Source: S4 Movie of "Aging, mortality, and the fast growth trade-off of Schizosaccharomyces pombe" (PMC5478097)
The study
The authors grow fission yeast (Schizosaccharomyces pombe) in a microfluidic device constantly supplied with fresh medium, follow the cells at the ends of narrow observation channels (old-pole cells) for tens of generations, and ask whether these lineages age and how protein aggregates relate to division and death.

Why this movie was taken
It is part of the description of protein aggregates in unstressed cells. Strain HN0045 is grown in rich medium (YE) at 32°C. Green: Hsp104-GFP, expressed from its own chromosomal locus; Hsp104 is a disaggregase used as a marker of protein aggregates, which appear as bright foci. Magenta: mCherry, expressed constitutively in the cells. The two fluorescence channels are merged; strong overlap looks white. One field of view shows two rows of vertical observation channels with cells lined up in single file. Imaged every 5 min; the movie uses images taken every 10 min. Printed clock 0 to 5980 min. Scale bar 10 µm.

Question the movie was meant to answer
How do Hsp104-GFP foci and the mCherry signal behave over many generations in growing, dividing and dying cells?

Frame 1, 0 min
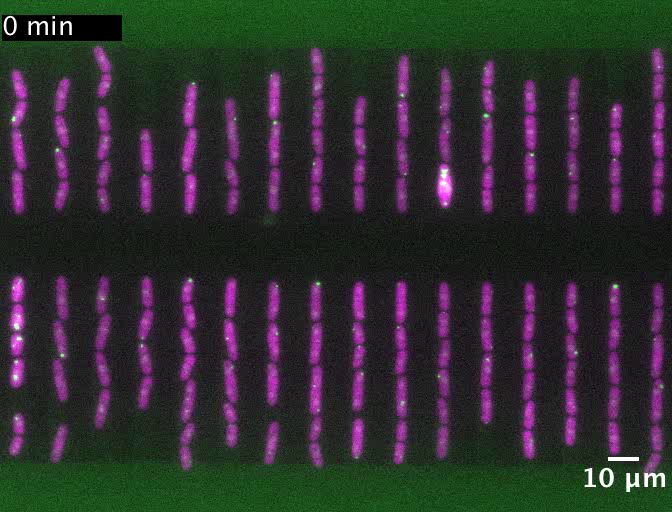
Fission yeast are rods that grow at their tips and divide by a septum across the middle, so each daughter inherits one old end and one newly made end. Here each file of cells descends largely from the cell at the closed end of its channel, against the central wall. That cell keeps its old pole, while its descendants are pushed toward the flowing medium, whose faint fluorescence fills the trenches. At roughly two hours per cycle, typical of rich medium at 32°C, 5980 min would cover some tens of generations. Hsp104 binds misfolded protein and helps pull it apart, so a focus marks an aggregate. The test is whether aggregates build up in old-pole cells and precede slower division or death.

Most cells now look healthy: slim rods of varied length, as expected of unsynchronised division, with even mCherry. Many have no clear focus and others one or a few small ones, often near a cell end or a junction between neighbours, so aggregates exist without imposed stress. Two exceptions stand out. One closed-end cell in the upper row is swollen and very bright in both markers, probably dying. In one lower-row file, several related cells share high signal and multiple foci, perhaps an inherited disturbed state, yet they keep a rod shape.

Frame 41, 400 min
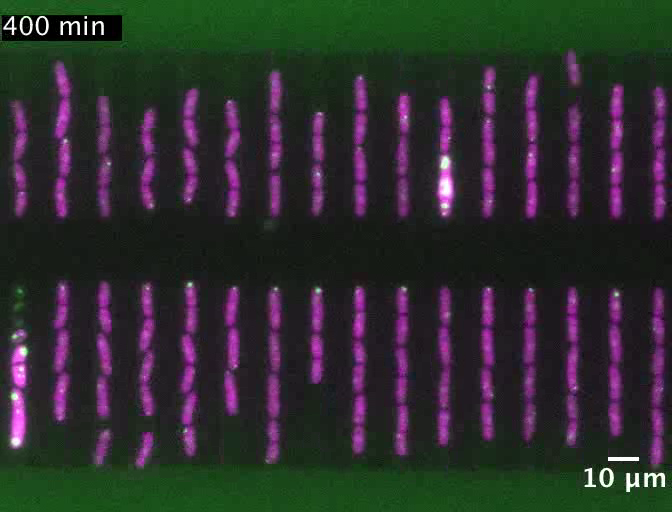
The disturbed lineage has begun to die, starting with its old-pole cell and spreading to the cells next to it. The old-pole cell loses its mCherry at about 210 min and two neighbours follow by about 260 min. Only small Hsp104-channel remnants stay, as expected if membranes failed and soluble protein leaked out while insoluble or autofluorescent debris stayed. The relative beside them is now shrunken and dimmer, probably failing too. The remaining relatives are very bright in both markers, thicker and with large foci; they still lengthen slightly and then almost stop by about 340 min, so growth is impaired across the lineage. High mCherry may reflect continued synthesis without dilution by growth.

Healthy files keep growing and shedding cells into the medium. Several lower-row old-pole cells have a focus at the closed-end pole in every view from 0 to 400 min, so an aggregate can be retained there through probably a few divisions while its file stays productive. Having a focus is therefore not in itself lethal on this timescale.

The swollen upper-row cell remains intact and lengthens about 1.5-fold, from roughly 14 to 20 µm, by 300 min before it stops, with its Hsp104 signal rising. "Probably dying" is therefore still unproven.

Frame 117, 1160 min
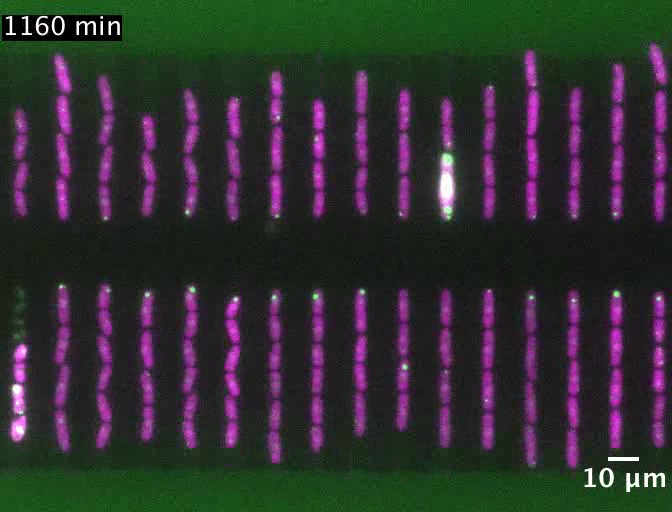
Old-pole cells are gradually gaining visible aggregates while still supporting growing files. At 1160 min most lower-row closed-end cells carry an Hsp104 focus, several of them absent or faint at 400 min. Upper-row cells have fewer, smaller ones. Persistence at the old pole over probably about six cycles fits limited mobility: a focus beside a pole that never moves stays with the cell keeping that pole. In other work on fission yeast, Hsp104 aggregates move by diffusion, more slowly the larger they are, without following the cytoskeleton [PMC4061010]. Fusion or continued deposition could brighten them.

Retention can fail. In one lower-row file the focus shifts away from the closed end, and by 1160 min a bright focus sits in a cell farther along while the old-pole cell has none. A division probably passed the aggregate to the new-pole daughter.

The swollen upper-row cell neither lyses nor lengthens further, but its Hsp104 signal rises at least 1.7-fold and dense masses fill its ends, so lasting arrest with mounting aggregation fits better than imminent death. Rods beyond it keep advancing and shedding. In the disturbed lower-row lineage the shrunken relative empties by about 500 min; the other cells stay compact and barely advance.

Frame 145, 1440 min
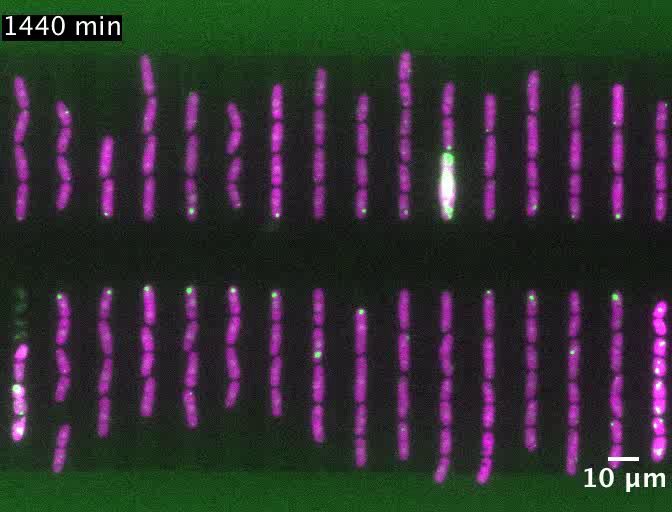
A second whole lineage enters the bright, aggregate-rich state. In the last lower-row file, small foci and raised mCherry first appear in inner cells by about 1190 min; ordinary-looking outer relatives are shed by about 1270 min, and all remaining cells become very bright by 1350 min. The front then nearly stops, and the cells become short and rounded, suggesting division outlasted elongation. A single cell's inherited aggregate cannot easily explain this synchrony. A defect inherited from a recent common ancestor could, and would suit the spared outer relatives; a local shortage toward the closed end is the alternative. Neighbouring files stay healthy.

Aggregate loss is clearer now. In two other lower-row files, the focus starts near the old pole, drifts inward from about 1300 min and lies about 21 µm from the closed end by 1440 min. A division probably gave it to the new-pole daughter. Both old-pole cells lack a bright focus, yet their files keep growing. The displaced focus noted earlier leaves its file by 1300 min.

The swollen upper-row cell is unchanged in length, and its Hsp104 signal still creeps up.

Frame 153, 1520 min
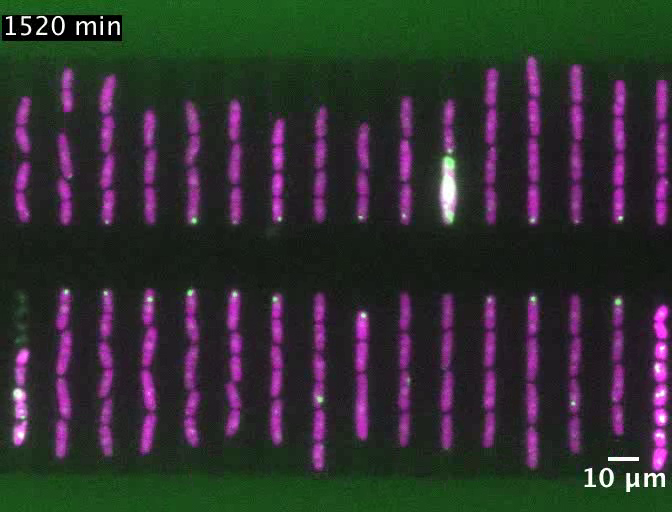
Aggregate-bearing old-pole cells continue to grow and divide, while foci already displaced are carried toward the exit. Several lower-row old-pole cells complete division by 1520 min, and the short daughter at the closed end keeps the focus. This supports retention near an immobile old pole, with no obvious immediate growth cost. In the two files whose foci had moved inward, the foci travel about 15 µm farther out, probably pushed along with their host cells by growth behind them; neither old-pole cell regains a bright focus.

These travelling foci also measure growth. Each moves from about 21 to about 36 µm from the closed end in 80 min, which implies that the cells behind it double in roughly 100–115 min, close to the two-hour cycle assumed at the start. One upper-row file gains more, about 1.8-fold as two long rods become four, but part of that comes from daughters separating and rounding at their new ends. Its closed-end cell carries a small focus.

Both disturbed lower-row lineages barely advance and stay bright with multiple foci, so their impairment persists; the swollen upper-row cell is unchanged.

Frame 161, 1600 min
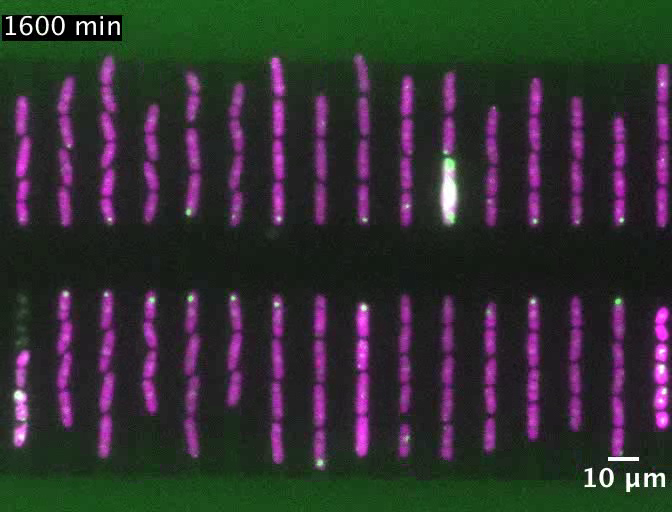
A third lower-row lineage appears to be entering the bright, slow-growing state. mCherry rises in all its cells to about 1.5 times the field's typical level, the old-pole cell's focus brightens and small Hsp104 spots appear farther along. Its file lengthens only about 1.2-fold in 80 min, while an upper-row file with a polar focus lengthens about 1.7-fold without shedding. Slower growth with continued synthesis would concentrate mCherry, although increased expression could contribute. The outermost rod was already about 22 µm long at 1520 min and divides only near 1600 min, suggesting delayed division. Again, change across related cells points beyond one inherited aggregate to a shared defect or local condition.

Elsewhere, old-pole retention holds. In one lower-row file, the long closed-end cell divides near 1570 min and its old-pole daughter keeps the focus. Of the two displaced foci, one leaves with shed cells after 1590 min and the other is now at its file's outer tip, so both old-pole lineages remain cleared. The last lower-row file shortens by shedding, not visible lysis; the swollen cell persists.

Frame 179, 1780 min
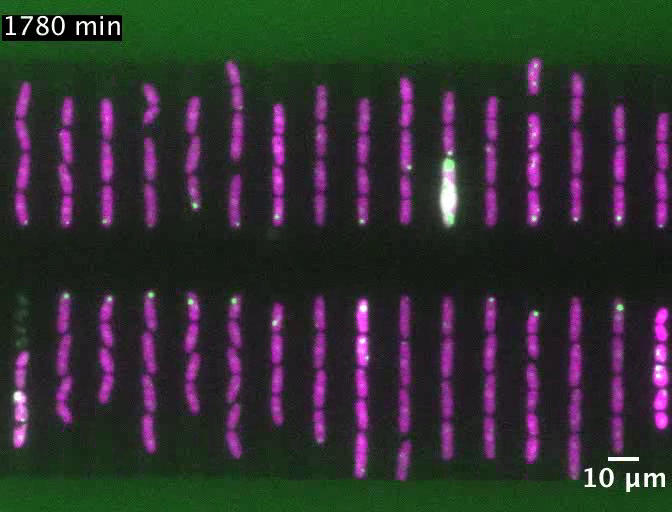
The third affected lower-row lineage stays impaired but is not arrested. After its long outer rod leaves between 1660 and 1690 min, the file lengthens only about 1.2-fold by 1780 min, although its cells still divide. Its mCherry is now highest toward the closed end, where the old-pole cell keeps a large focus and the next cell has several. That could reflect dilution in better-growing outer cells, so the defect need not be equally severe in all relatives.

An upper-row file may be starting the same course: by 1780 min its mCherry has risen and small foci dot all its visible cells, while growth since 1720 min looks slow. Recovery remains possible.

Elsewhere, one upper-row old-pole cell shifts away from the central wall, yet its focus stays at its pole. This favours slow aggregate movement near a fixed cell end over contact with the wall. In one lower-row old-pole cell the focus has drifted inward, so loss at a later division is possible, and in one upper-row file a focus about 6 µm from the closed end at 1600 min is carried to about 19 µm. The older disturbed lineages and the swollen cell are essentially unchanged.

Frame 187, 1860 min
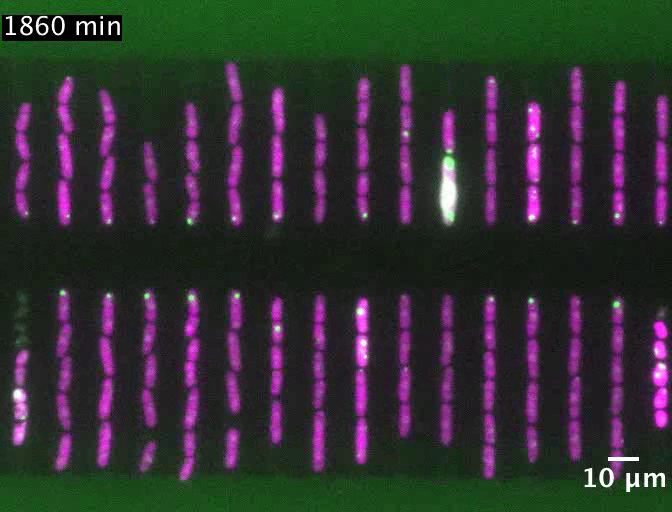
The old-pole cell of the second disturbed lineage has died. Between about 1790 and 1810 min the closed-end cell of the last lower-row file loses its mCherry, leaving a faint remnant, probably after its membrane failed. Its five relatives remain bright and compact. In both disturbed lineages, then, the old-pole cell died first although its relatives shared the abnormal state; old-pole age may add risk, but two cases cannot establish it.

The suspected upper-row lineage now looks clearly impaired: after shedding its outer cell by 1790 min it barely lengthens, and mCherry and small foci stay high. The third affected lower-row file still grows about 1.2-fold. By contrast, two lower-row files with polar foci lengthen about 1.6-fold.

The predicted aggregate loss appears to happen: a septum now separates the inward-drifted focus from the old-pole daughter. The displaced upper-row old-pole cell returns to the wall with its focus still at the pole.

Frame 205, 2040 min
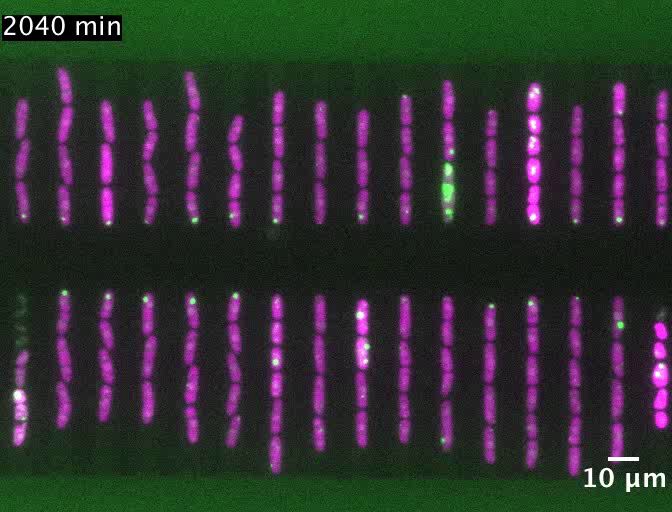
The swollen upper-row cell finally dies, after about 1,500 min with no further lengthening. It narrows abruptly between 1880 and 1900 min and loses about a third of its Hsp104 signal. Its mCherry fades later, mostly after 1940 min, leaving by 2040 min a slim remnant with several Hsp104-bright masses. Sudden loss of turgor with escape of soluble protein, then slower leakage or breakdown, would explain this; very strong mCherry may hide its first loss. The rods beyond keep growing and shedding cells, so this death does not halt its surviving descendants.

The affected upper-row lineage deteriorates: its file lengthens only about 1.2-fold in 180 min, yet splits into six short, very bright cells with large foci. Division again outlasts elongation, as in the second disturbed lineage.

Aggregate clearance does not guarantee vigour. In the lower-row file that recently lost its focus from the old-pole cell, the stretch behind that focus only about doubles in 180 min, and mCherry rises slightly. In another lower-row file the focus drifts some 7 µm inward, probably leaving the old-pole cell. Other polar foci mostly persist in growing files.

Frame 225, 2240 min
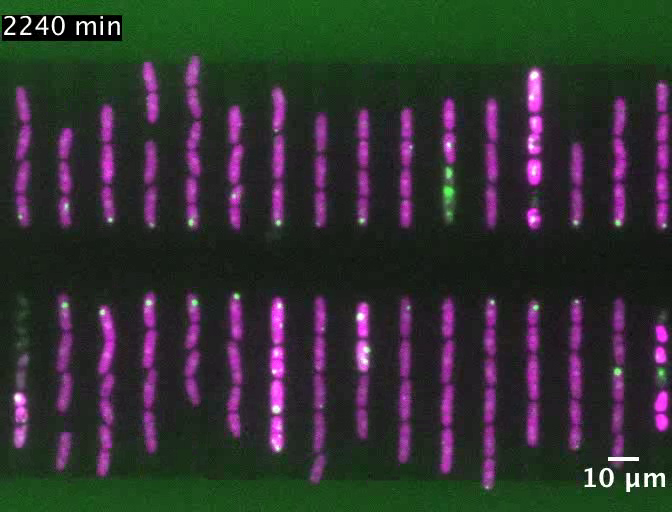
A fourth lower-row lineage has entered the bright, aggregate-rich state. mCherry rises first in inner cells, while the outer pair stays near normal until shed near 2110 min; then foci multiply in all remaining cells. The file lengthens only about 1.1-fold in 100 min. The old-pole cell had lost its large focus to a relative by 1860 min, and that aggregate still sits inside the failing file. A focus in the old-pole cell itself is therefore not a necessary precursor, although this lineage was not aggregate-free.

Death now strikes elsewhere in affected files. In the upper-row lineage, the cell next to the old-pole cell loses its mCherry by 2240 min while the old-pole cell stays bright. In the last lower-row file, an inner relative empties by 2210 min, leaving an Hsp104 focus. This weakens my suggestion that old-pole cells die first.

In the third affected lineage, the two closed-end cells barely change, yet their outer relatives grow and shed cells with near-normal mCherry, so descendants can probably escape. Elsewhere, several lower-row polar foci persist in productive files, while two upper-row foci lie about 7 and 10 µm inward, possibly leaving their old-pole cells.

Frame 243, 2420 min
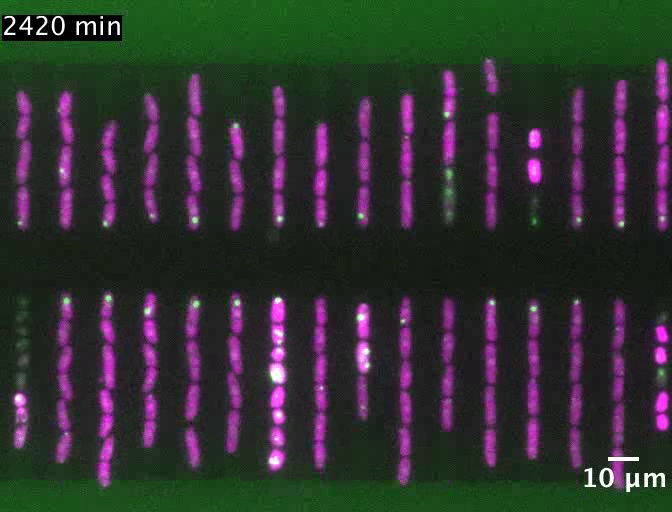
The affected upper-row lineage loses its old-pole cell. Between about 2270 and 2330 min, that cell shrinks and loses its mCherry, leaving an Hsp104 focus, as expected if soluble protein escaped while aggregated material stayed. Its inner neighbour had died first. The outer relatives leave after 2390 min without visible lysis or growth, probably detaching, and two bright, compact cells remain.

The fourth affected lower-row lineage lengthens only about 1.1-fold in 180 min yet divides into about eight short, rounded cells, one intensely Hsp104-bright. Division again outlasts elongation. In the first disturbed lineage, another relative gradually fades to a remnant. The swollen cell's remains also dim, suggesting slow breakdown.

One inward-drifted upper-row focus is now in the next cell outward, confirming clearance from the old-pole cell; the other reaches its file's outer tip. A lower-row focus that began drifting before 2040 min is carried out and gone by 2390 min. All three files keep growing. Most other polar foci persist in productive files, and outer cells of the third affected lineage still grow and shed, supporting escape.

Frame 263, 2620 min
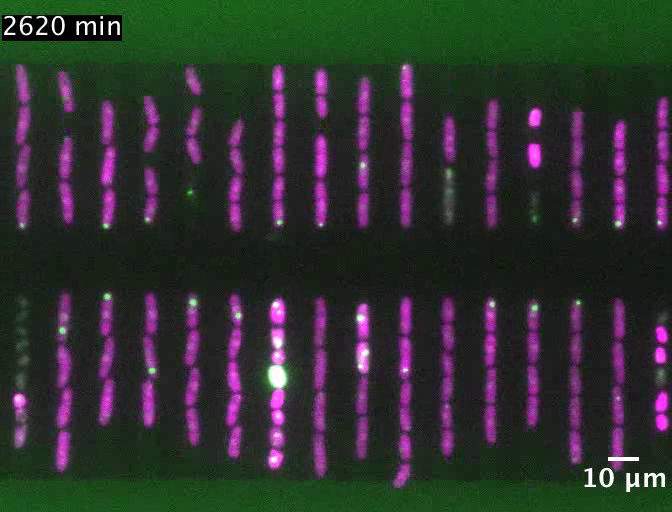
An old-pole cell dies abruptly with no bright, slow-growing phase. In one upper-row file whose mCherry was ordinary and whose cells were still growing, the closed-end cell looks normal at 2580 min and has lost its mCherry by 2590 min, leaving only its Hsp104 focus, dimmer and displaced about 8 µm from the closed end. Probably its membrane failed within minutes and soluble protein escaped while the aggregate stayed. Its surviving relatives keep normal signal, and the nearest has become two short cells by 2590 min. This cell had long carried a polar focus, but so do many productive old-pole cells, so the focus cannot be called the cause.

Elsewhere, aggregates leave without killing their former hosts. One upper-row focus travels about 17 µm outward since 2420 min, and two lower-row foci reach about 25 µm from the closed end while their old-pole cells keep dividing. Two more lower-row foci have drifted about 7 and 12 µm inward.

The fourth affected lineage stops lengthening. One of its cells swells and becomes intensely Hsp104-bright, suggesting heavy aggregation or Hsp104 induction, but it has not lysed.

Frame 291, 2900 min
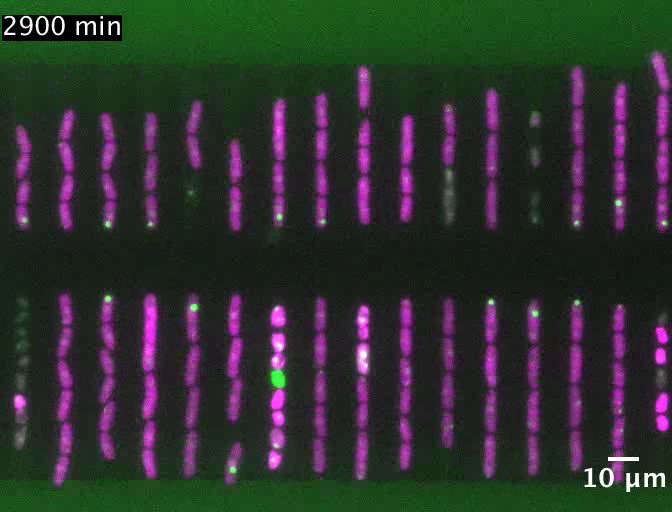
The swollen, Hsp104-rich cell of the fourth affected lineage dies. It shrinks somewhat and loses its mCherry, abruptly between 2810 and 2850 min, while an intense Hsp104 signal fills its remains. Probably its membrane failed and free mCherry escaped, while Hsp104 stayed trapped with aggregated protein. Its relatives remain bright and compact.

The affected upper-row lineage goes extinct in its channel: one of its last two cells fades by 2760 min and the other by 2900 min. By contrast, relatives of the old-pole cell that died abruptly resume growing and shedding, so that death was not a lineage-wide failure.

Three displaced lower-row foci have left their files and a fourth reaches its file's outer tip, so four old-pole cells have been cleared by outward transport. One of these cleared cells is about 25 µm long, with raised mCherry and no clear septum by 2900 min, suggesting delayed division. Its file still lengthens about 1.4-fold in 80 min, so this is not the slow-growing state seen elsewhere, and recovery is possible. Many polar foci elsewhere persist in growing files.

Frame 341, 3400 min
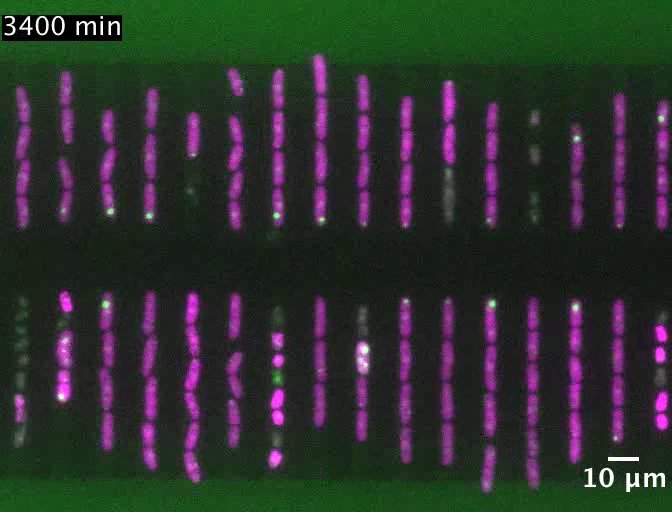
A fifth lower-row lineage enters the bright, aggregate-rich state, and quickly. Its old-pole cell had no clear focus at 2900 min. Small foci appear in the file by 3230 min, and inner cells brighten from about 3260 min. Two or more outer relatives in the same channel keep ordinary mCherry and are shed by 3380 min. The cell beside the old-pole cell empties near 3340 min, probably through membrane failure, and by 3400 min the remaining cells are very bright. The sharp border between affected and ordinary neighbours favours a defect inherited by one branch over a condition of the whole channel.

In the third affected lineage, the old-pole cell fades gradually, its outer half first, and is a remnant by about 3400 min; its outer relatives still grow and shed. In the fourth, the old-pole cell and an outer relative empty by 3150 min, and the Hsp104-rich remains dim, probably degrading.

The 25 µm cell divides by 2930 min. mCherry across its file reaches about 1.5 times the field's typical level near 3000 min, then returns to ordinary as growth continues, so raised mCherry alone is reversible.

Several foci drift inward and are carried outward in both rows, clearing their old-pole cells. Elsewhere a focus-free lower-row old-pole cell gains a polar focus, so aggregates can form anew.

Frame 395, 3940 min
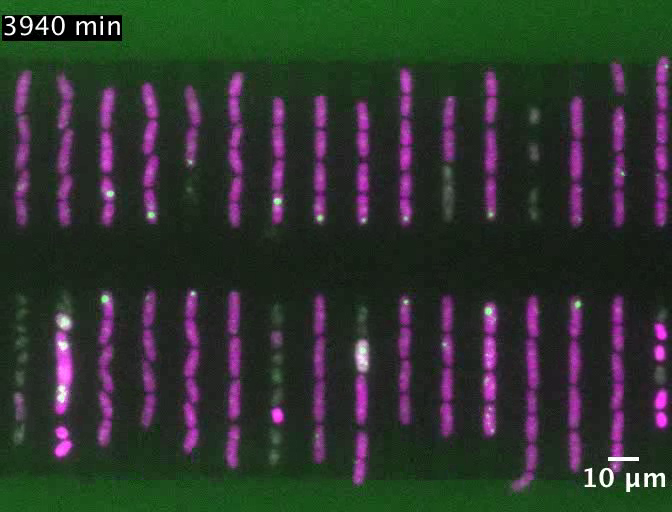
The fifth affected lineage now shows the opposite imbalance to the others: growth without division. Its old-pole cell loses its mCherry by 3490 min, probably through membrane failure. A surviving relative then swells and lengthens to about 28 µm by 3940 min with no clear septum and with Hsp104 foci clustered toward both ends, suggesting blocked division. So division outlasting elongation, as I stressed earlier, is not a general rule of this state.

The fourth lineage nears extinction: one cell empties by 3490 min and two more between 3580 and 3670 min, leaving one bright cell.

A sixth lower-row lineage probably enters the state. From about 3850 min mCherry rises and foci multiply throughout its file, which lengthens only about 1.15-fold in 90 min. Its old-pole cell had long kept a large focus, unlike that of the fifth, so onset occurs with or without one.

Elsewhere, polar foci persist in growing files, one lower-row old-pole cell gains a focus, and two upper-row foci drift inward.

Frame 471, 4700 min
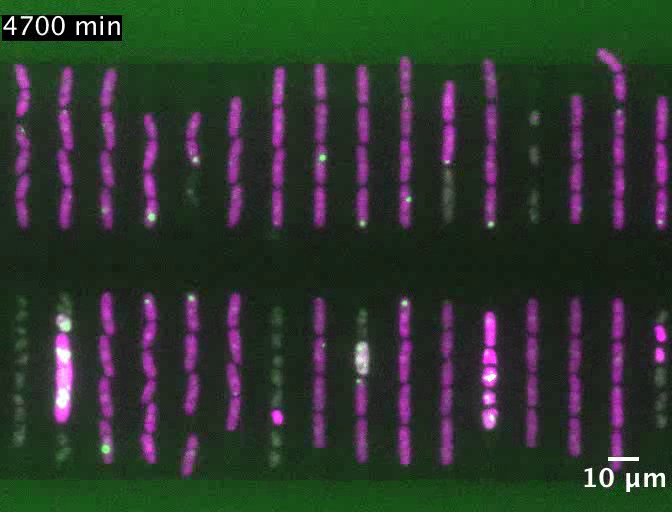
The sixth lower-row lineage collapses into the bright state. It still lengthens until about 4070 min as mCherry surges; by 4190 min it has lost outer cells and become five cells, most of them compact, with large foci, which then barely change. Here division again outlasts elongation. The old-pole cell loses its dominant focus between 4100 and 4190 min while relatives carry the largest ones, though intense mCherry may mask it.

The elongated cell of the fifth lineage has stopped lengthening. Its last two small outer relatives lose mCherry in turn, by 4070 and 4320 min, probably through membrane failure, and the last lower-row file loses two more cells by 4320 min. The first disturbed lineage is extinct by 4070 min.

In ordinary files, aggregate clearance is common: at least three foci in each row travel outward, leaving cleared old-pole cells in growing files, while other old-pole cells gain polar foci. Surviving cells beside dead old-pole relatives in three files carry foci at the end abutting the remains. This fits retention at a stationary pole, even without wall contact.

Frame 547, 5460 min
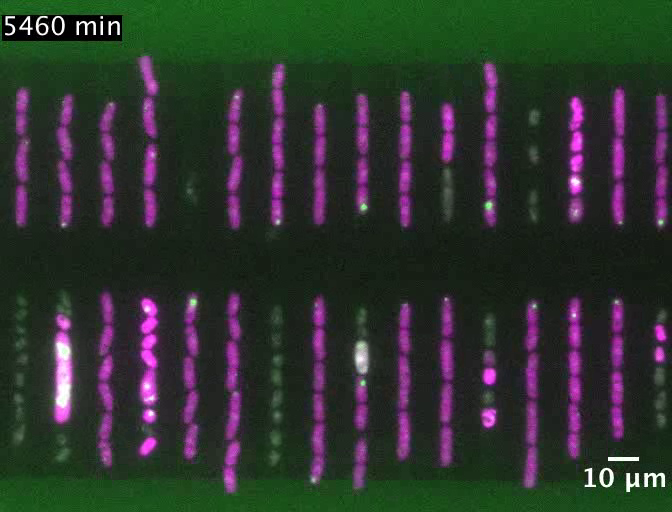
A seventh lower-row lineage and a second upper-row lineage enter the bright state. In the lower one, mCherry rises in the inner cells from about 5080 min while two outer relatives stay ordinary until shed near 5130 min; by 5330 min about eight short, rounded cells remain, and by 5460 min one near the exit has emptied, probably through membrane failure. Its old-pole cell already carried a focus, but the neighbouring old-pole cell keeps an equally prominent one while its file stays healthy. The upper-row lineage lacked a clear polar focus at 4700 min, so aggregate burden alone again predicts onset poorly; its old-pole cell is already dimmer than its relatives by 5290 min.

The fourth lineage goes extinct by 5210 min. In the sixth, an inner cell empties by 4740 min, the old-pole cell by 5120 min, and a third is fading by 5400 min.

Retention beside dead relatives proves impermanent: one such upper-row focus moves outward and leaves by 5460 min. In another file all survivors disappear after 5330 min, probably by detachment. Several more foci leave growing files, while three lower-row old-pole cells gain small ones.

